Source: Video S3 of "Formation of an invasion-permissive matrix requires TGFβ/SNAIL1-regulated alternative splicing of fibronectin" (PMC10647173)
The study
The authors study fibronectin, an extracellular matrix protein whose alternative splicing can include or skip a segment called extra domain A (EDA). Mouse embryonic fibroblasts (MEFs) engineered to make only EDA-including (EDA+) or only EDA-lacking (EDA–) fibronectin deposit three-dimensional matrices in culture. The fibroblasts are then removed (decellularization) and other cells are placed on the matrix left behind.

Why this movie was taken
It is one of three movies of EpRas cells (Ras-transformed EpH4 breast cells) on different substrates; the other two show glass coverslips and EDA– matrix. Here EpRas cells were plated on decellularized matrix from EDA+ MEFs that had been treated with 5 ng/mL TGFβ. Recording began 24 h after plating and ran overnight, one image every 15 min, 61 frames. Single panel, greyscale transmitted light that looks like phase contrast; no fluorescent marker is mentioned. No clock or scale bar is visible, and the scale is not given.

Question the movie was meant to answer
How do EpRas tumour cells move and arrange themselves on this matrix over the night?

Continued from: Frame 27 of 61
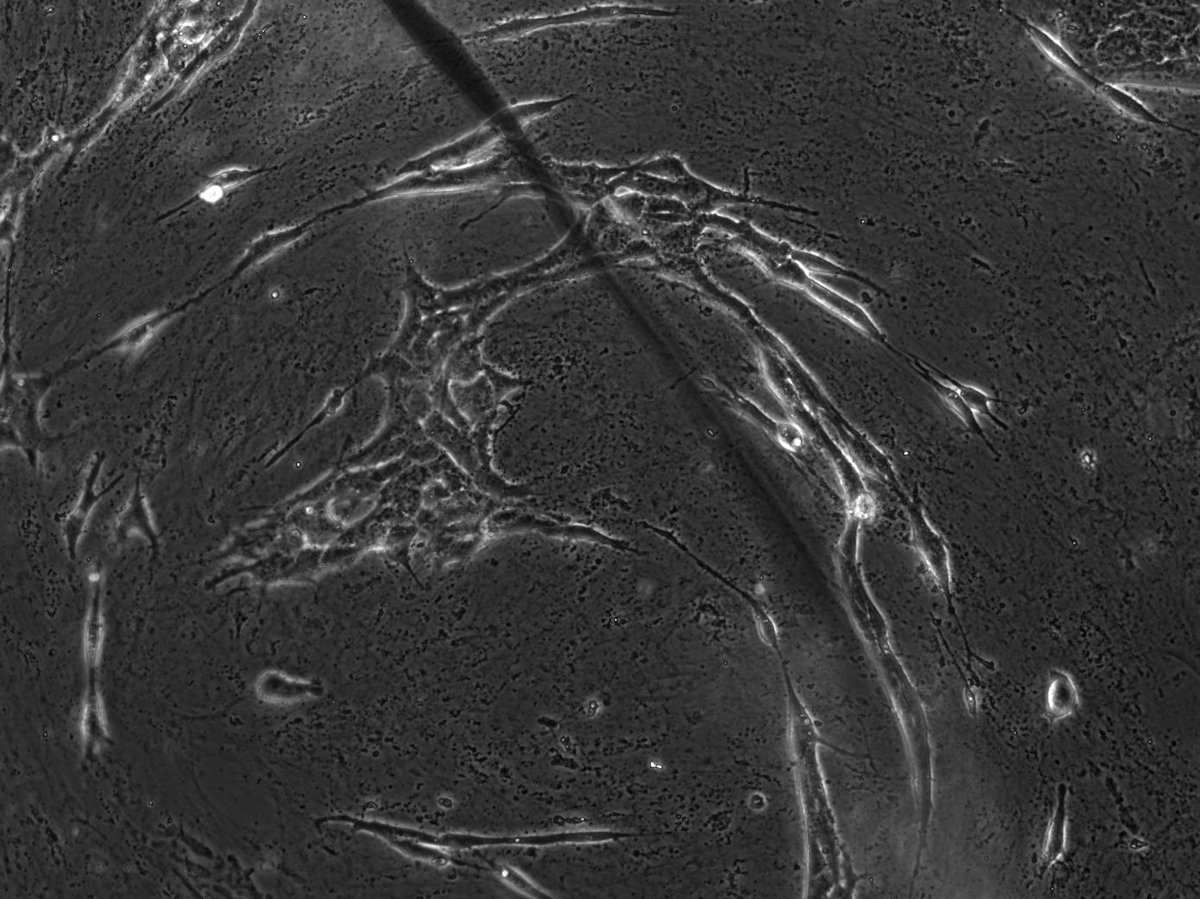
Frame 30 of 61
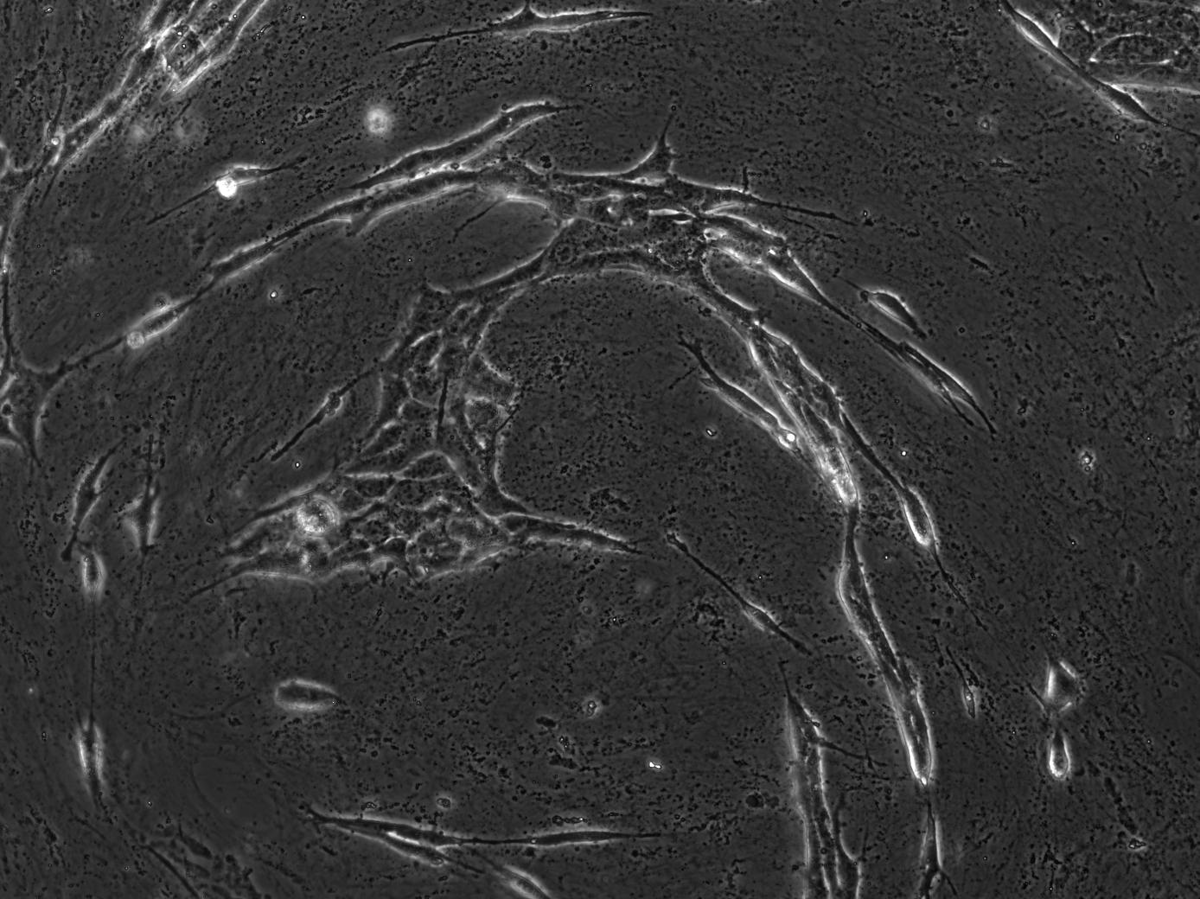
The EpRas cells complete two divisions inside the inner strand, adding cells to it without breaking it. The sphere at its branch point becomes a doublet along the strand's axis within 15 minutes, then flattens back into the cord. Its neighbour follows one frame later, leaving elongated cells and a small bright body. Retained contacts and aligned matrix probably favour this in-line return.

The far-right sphere, by contrast, never forms a doublet: it sprouts pointed processes as the spindle below climbs to meet it, so death or lasting arrest now looks unlikely.

The left sheet spreads flatter, its mesh closing into cells with clear shared borders, while one cell inside rounds, possibly for mitosis. Elsewhere, links trade. The outer cluster stretches back toward the upper island, but a short cell breaks free beside it. The spindle inside the arc loses the bundle below it and still has not joined the sheet, and the two aligned far-left cells separate further, drawing out a thin thread between them. Cohesion here seems selective rather than uniformly increasing.

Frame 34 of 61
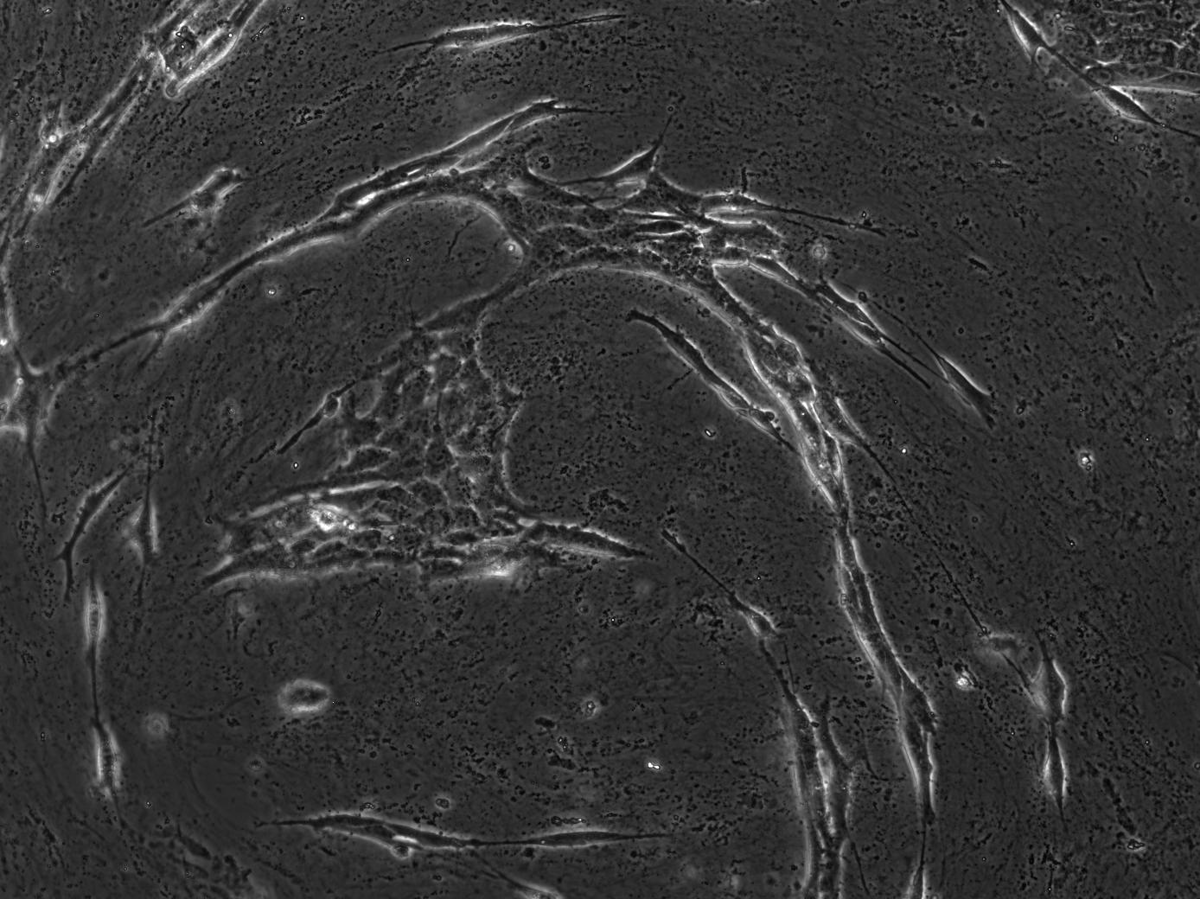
The EpRas cells are shortening trailing ends into existing strands while new tips advance, so the network is reshaped without dispersing. The outermost spindle of the inner strand draws its blunt lower end up over about 45 minutes and merges with it. A long thread remains along the arc, probably a retraction fibre or stretched process. On the opposite side, a neighbouring spindle pushes its tip up and inward. The short cell that had broken free slides down beside the outer cluster to its far end, so contact persists even as partners change.

The left arm is now a smooth, continuous cord reaching the far-left cell, while the neck between upper island and left sheet thins, consistent with tension. The sheet's round cell becomes a bright, lobed body, probably dividing in place.

Above the arc, the small bright body gives way to a spreading cell, weakening my suggestion of death. At far right, the former sphere is now a spindle aligned end to end with its neighbour.

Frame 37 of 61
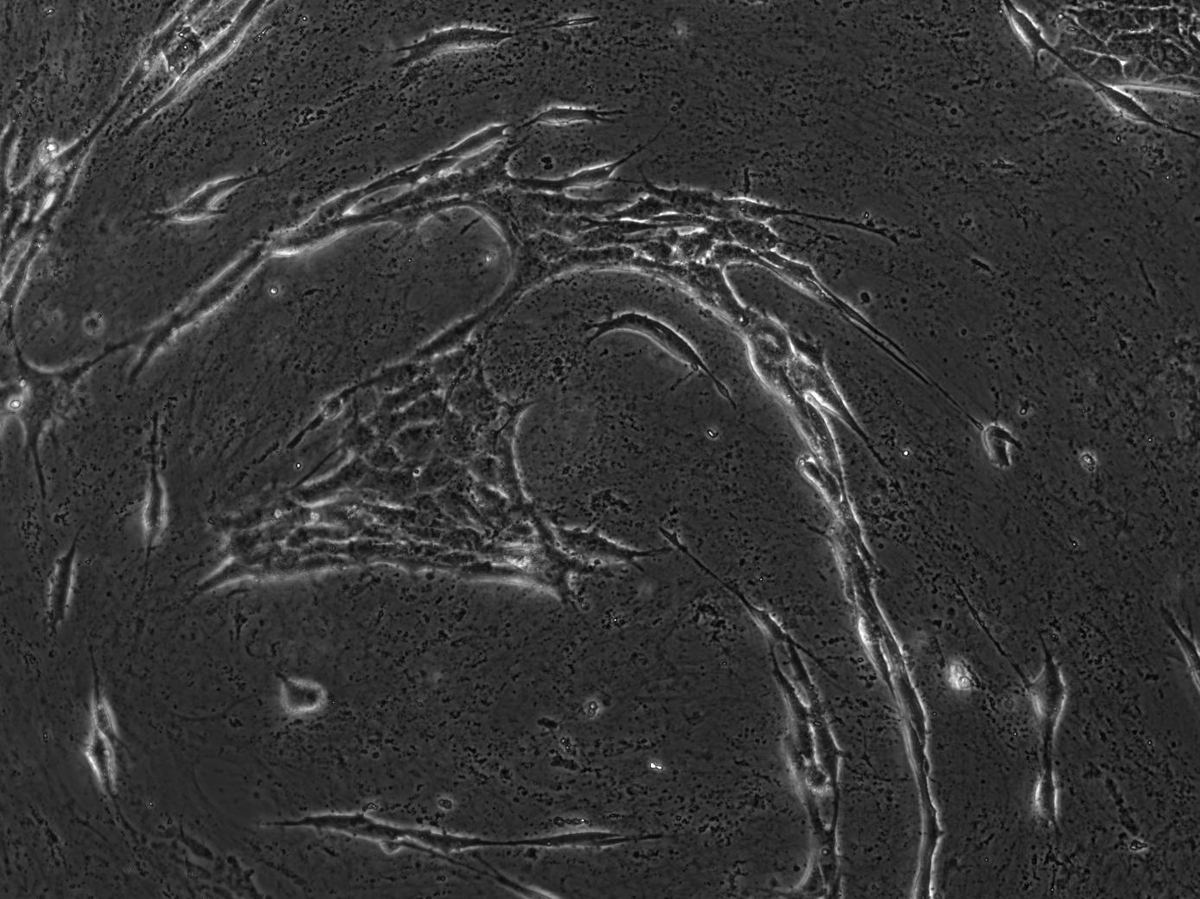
The EpRas cells show the limits of their cohesion here: one leaves the inner strand while others close ranks. The spindle inside the arc pulls free within about 30 minutes. Its front forks, then commits to one direction as its rear parts from the neighbour behind it, and that neighbour folds back into the strand. The freed cell bends to follow the arc, so the matrix probably steers it even without cell contact; competing protrusions resolving into one front is typical of migrating cells.

At the outer cluster, the end cell moves outward and shortens into a compact, rounded body on a long thread. That could be failed retraction of its tail or premitotic rounding. At the far left, one of two aligned spindles slides down until it overlaps the other.

The left sheet's bright body flattens among elongated cells, and its tip almost meets the lower bundle's process. The thread I linked to the inner strand now remains only beside the far-right spindle, so part of it probably belongs to that cell.

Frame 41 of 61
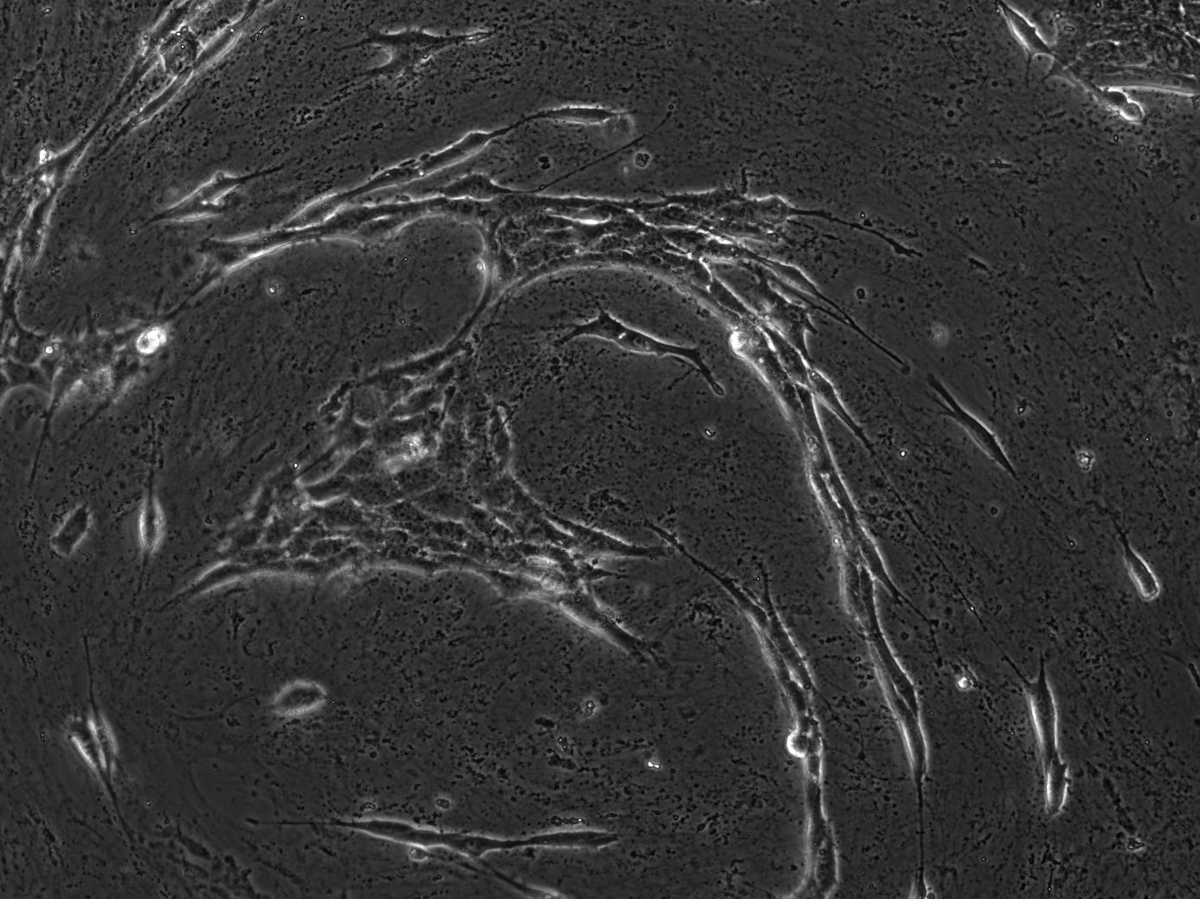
The EpRas cells are passing members from one collective to another, so cords persist as routes while their membership changes. The lower spindle of the left arm slides down the arc within 30 minutes and merges with the far-left cell, leaving a thin link to the upper island. A cell within that link then rounds and looks lobed 15 minutes later, probably in mitosis. Above it, a strand peels away from the island, its rounded end re-extending to meet the outlying spindle. These moves suggest that cells can trade weaker contacts for new ones while tracking the same matrix axis.

The freed cell inside the arc contracts, sprouts several processes, then re-elongates toward the inner strand; its commitment to one front was therefore only temporary. The outer cluster's compact cell becomes a slim spindle without dividing, which favours failed or delayed tail retraction over premitotic rounding. The inner strand's lower end thins to a thread as its cell bodies withdraw, while the left sheet pushes pointed cells from its lower corner. Round cells on both strands may be entering mitosis.

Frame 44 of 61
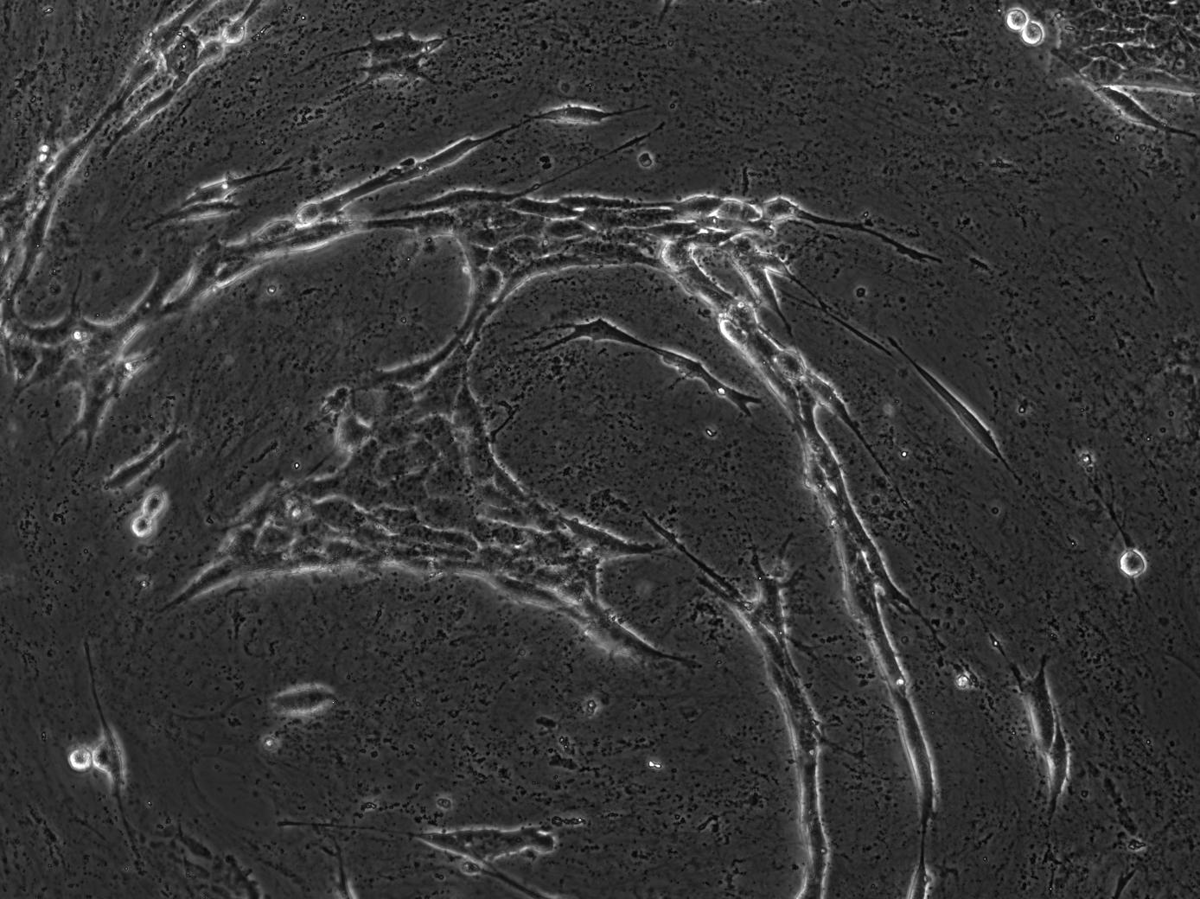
The EpRas population is dividing in several places at once while the upper island continues to turn into cords. Outside the collectives, a spindle left of the sheet rounds within 15 minutes, stays spherical for another 15, then becomes a doublet. A cell at the upper right goes from spindle to sphere to doublet over the same 45 minutes. The outermost cell on the right has stayed round for about 30 minutes on a thin thread, probably in mitosis but unproven.

In the left arm, a cell rounds, looks lobed 15 minutes later and then sinks back into the cord. The lobed cell near the far left also flattens as the link there widens, supporting division in place.

The upper island's right end contracts into compact, bright cells and splits open between the upper cord and inner strand, suggesting that tension exceeds some lateral adhesions. A long process still runs from it to the outer spindle. The freed cell inside the arc, meanwhile, extends almost to the inner strand, consistent with guided rejoining, though contact is not clear.

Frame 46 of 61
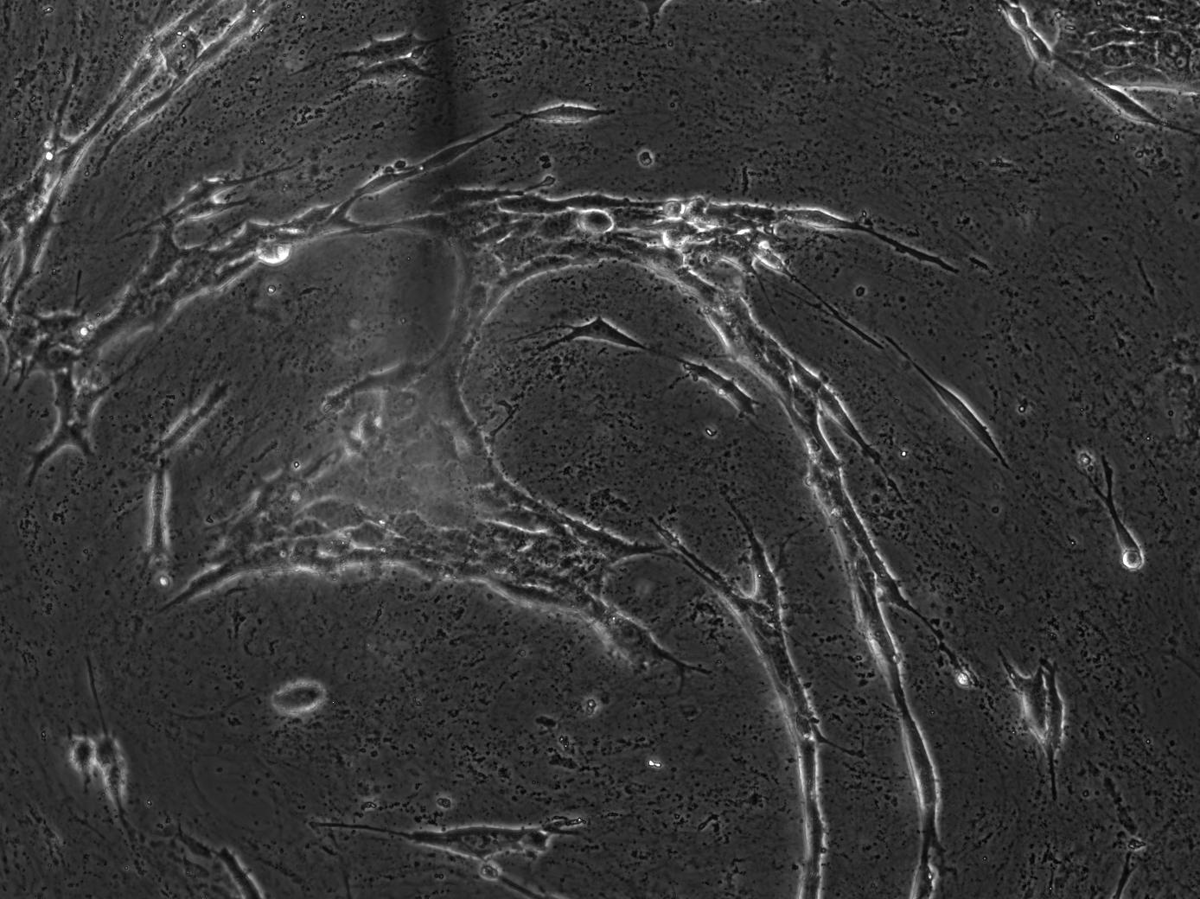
The EpRas daughters are rejoining the matrix quickly and straight. The doublet left of the sheet flattens and lengthens within 15 minutes, and by 30 minutes forms a slender profile whose upper end meets the neighbouring spindle; the two bodies can no longer be told apart. The upper-right doublet likewise elongates in line with its neighbour. At the lower left, a paired round body flattens beside a spindle, probably also a completed division.

The outermost right cell instead shrinks its round body while its thread thickens, with no doublet seen, so mitosis now looks less likely than I suggested.

Links change too. The lower bundle sends up a long new process, and its other arm now appears continuous with the left sheet's tip, although overlap is possible. The upper island's split narrows as compact cells flatten, so that loosening was partly reversible. Above the island, a long thin process retracts within 15 minutes. New round cells in the island and left arm may be entering mitosis; out-of-focus debris hides the sheet's own round cell.

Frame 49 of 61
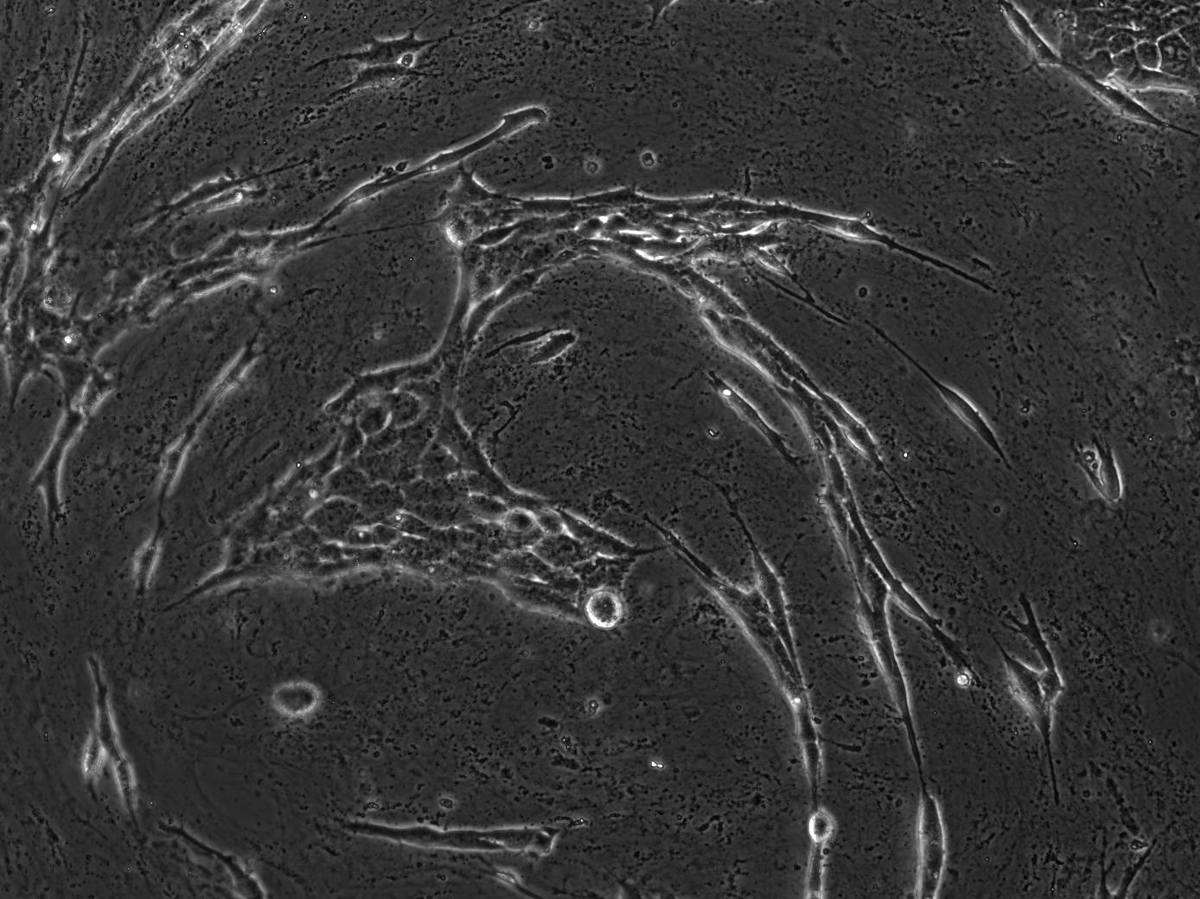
The EpRas left arm and upper island are parting, which shows that these cords can fail as well as persist. Their thick bridge thins to a thread within 30 minutes and is barely traceable by 45, while the island's end draws into a compact, pointed corner. Recoil under actomyosin tension probably explains this, although cells pulling toward opposite ends would look similar. The arm's round cell becomes lobed and flattens back, consistent with division in place.

Inside the arc, the freed cell comes apart: its thin bridge snaps within 15 minutes and two bodies remain, each shortening toward its own end. No rounding preceded this at 15-minute sampling, so a cell torn by its own traction, or two that had overlapped, seems likelier than ordinary mitosis. Left of the sheet, the merged profile resolves into a file of three cells, still joined by thin processes, as the uppermost advances along the matrix axis.

In the lower bundle, a cell rounds within 15 minutes, is a doublet by 30 and flattens in line, while a second rounds just below it. The sheet's lower corner withdraws its process into a sphere within 15 minutes, perhaps for mitosis. The outermost right cell flattens and moves its body up along its thread, arguing further against mitosis.

